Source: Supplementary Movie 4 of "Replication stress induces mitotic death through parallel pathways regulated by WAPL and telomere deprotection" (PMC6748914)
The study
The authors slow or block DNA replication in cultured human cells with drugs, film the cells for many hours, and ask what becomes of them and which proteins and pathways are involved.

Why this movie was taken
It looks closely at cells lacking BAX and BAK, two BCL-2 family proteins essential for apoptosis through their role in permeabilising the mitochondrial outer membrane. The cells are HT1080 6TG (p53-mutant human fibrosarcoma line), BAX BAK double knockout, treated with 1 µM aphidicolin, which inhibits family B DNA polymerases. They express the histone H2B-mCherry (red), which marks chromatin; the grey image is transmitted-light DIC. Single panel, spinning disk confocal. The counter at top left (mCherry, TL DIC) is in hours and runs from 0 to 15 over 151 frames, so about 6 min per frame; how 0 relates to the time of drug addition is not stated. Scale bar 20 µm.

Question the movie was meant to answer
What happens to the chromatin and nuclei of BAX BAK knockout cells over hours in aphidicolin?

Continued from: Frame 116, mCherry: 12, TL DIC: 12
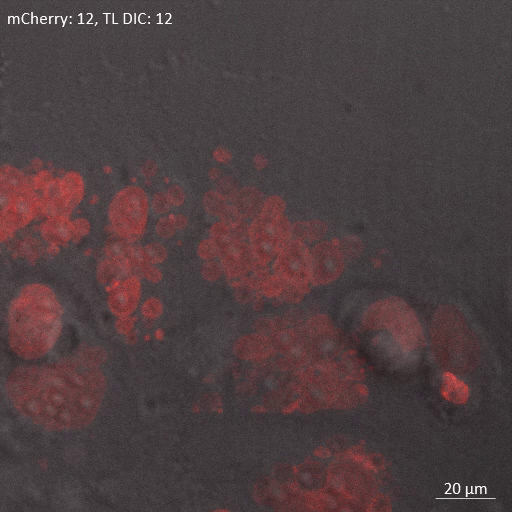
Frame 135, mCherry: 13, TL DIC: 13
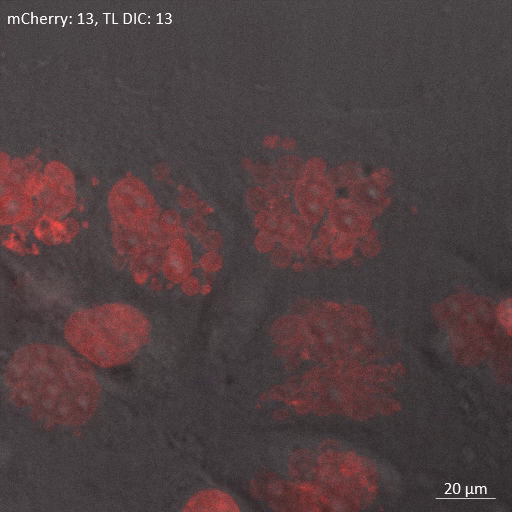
The cells that left mitosis without segregating their chromosomes are surviving and spreading, and no condensed mitotic figure is visible in the field now. The dimmer multilobed cell widened over about 1.5 h, and its row of nuclei became a broad cluster. Its lobes neither fused nor recondensed, so separate envelopes probably persist. The upper cluster also opened out, consistent with cytoskeletal forces spreading its many nuclei as the cell flattens.

The single-nucleus cell flattened too. Its smooth nucleus grew from about 18 by 25 to 21 by 29 µm within the focal plane, early in the interval, so flattening is likelier than DNA synthesis. The rounded far-right cell apparently spread within about 18 min, revealing a broad, dim, lobed nucleus, although overlapping cells make its identity uncertain.

In the bright cell, the lower small lobes turned dense and patchy during the last 40 min or so, while its large lobes stayed smooth. Ruptured micronuclei elsewhere can compact their chromatin similarly, so local envelope failure is possible; adhering dead-cell debris is another explanation.

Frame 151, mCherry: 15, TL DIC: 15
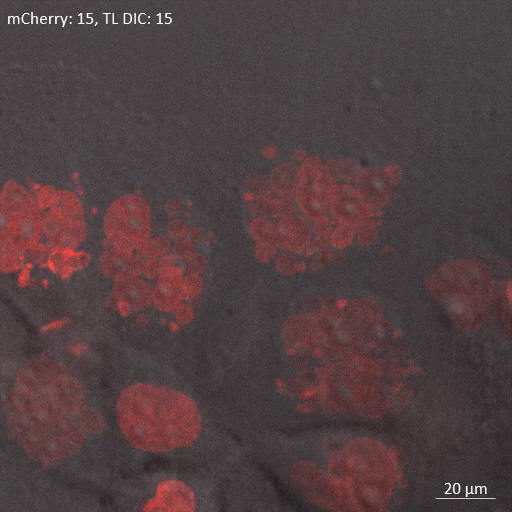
The multilobed cells that left mitosis have settled into a stable interphase-like state. Over this last stretch the nuclei of the four clusters in full view neither fused, recondensed nor broke up, and pale, nucleolus-like spots inside many lobes suggest working nuclei. The upper cluster has now lasted nearly 10 h, so failed segregation was not promptly lethal here. Without BAX/BAK-competent controls, the movie cannot say how much the knockout helped. In the partly visible multilobed cell at the bottom, the small outer lobes stopped being resolved as the cell thickened; a change of focus is likelier than fusion.

The single-nucleus cell migrated roughly 30 µm away from its neighbours. Its nucleus grew by only about a tenth in area, which supports flattening for the earlier growth.

The bright cell's dense patches moved with it and stayed rim-like while its large lobes remained smooth. Ruptured micronuclei now look likelier than loose debris, though attached debris remains possible.

Below it, a thin chromatin bar and a smaller piece gradually came into focus. Their spacing held for about an hour without decondensing, which argues against normal anaphase; a stalled mitosis or dead-cell fragments would fit.

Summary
Aphidicolin slows the DNA polymerases, and checkpoint signalling should hold cells with unfinished replication out of mitosis. The hold was incomplete here: interphase nuclei kept condensing their chromatin, at about 0.7, 1.5, 2.2, 3, 5 and 6 h. Chromosomes congressed, so spindles were working, but plates were ragged, lost and re-formed, or three-armed. No clean anaphase was seen. The spindle assembly checkpoint was probably withholding APC/C-Cdc20 activity, for about 4 h in the upper-right cell, 5.5 h in the right-hand cell and just over 3 h in the later top-left cell. All three then left mitosis, at about 5, 8 and 9.5 h, the last after a failed division. Within tens of minutes their chromatin softened into many rounded lobes, probably as envelopes re-formed around scattered chromosome groups, and the cells flattened. A small rounded cell seems to have slipped out at about 7 h with one smooth, undivided nucleus. The left cell took another path: after about 3.5 h its chromatin collapsed, brightened and broke into dense pieces that never softened, so it probably died. By 15 h multilobed nuclei dominated the field, many lobes holding nucleolus-like spots. Several other mitotic cells left focus, so their fates are unknown.

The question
Nuclei that began smooth and single went through prolonged, disordered mitosis and mostly became clusters of unequal, decondensed lobes and micronuclei, in cells that stayed intact to the end. The 0 h frame shows mostly single nuclei, though at least one lobed, micronucleated cell was already present; 5 and 7 h show early exit and three-armed arrest, 10 h a failed segregation, and 15 h the persistent clusters. The movie answers clearly what happens to chromatin in the cells that could be followed through exit. It answers only partly for the population, because cells were lost, one followed cell probably died and several dense loose bodies may be dead. A companion movie of the parental line at the same dose shows mitotic cells blebbing and their chromatin collapsing into bright, compact pieces, but those examples were picked, so they give no rates. Without matched BAX/BAK-competent cells and an untreated control, this movie cannot show that the knockout or aphidicolin caused these outcomes.

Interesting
Three-armed chromosome arrays recurred in at least two cells, both visible at 7 h. Tripolar spindles are likely, from extra centrosomes, split poles or earlier failed divisions; I am moderately sure. Imaging centrin and tubulin live would test this, and tracking each cell's previous division would separate the causes.

Alignment was repeatedly lost and sometimes regained during arrest. In other human cells, a long metaphase arrest makes chromosomes scatter through partial loss of cohesion, and strengthening cohesion reduces it (PMC3149067). That could explain the scattering here, but regained plates favour slipping chromosomes or a reorganising spindle; my confidence is low. Chromosome spreads would show whether sisters had separated, and WAPL depletion should reduce scattering if cohesin loss drives it.

Some small lobes of the bright top-left cell turned dense and patchy from about 12.5 h and stayed so to 15 h, while its large lobes remained smooth. Micronuclear envelope rupture is plausible, and permits but does not ensure cGAS binding (PMC9894866); attached debris is not excluded, and my confidence is low to moderate. An NLS reporter with tagged cGAS would distinguish them.

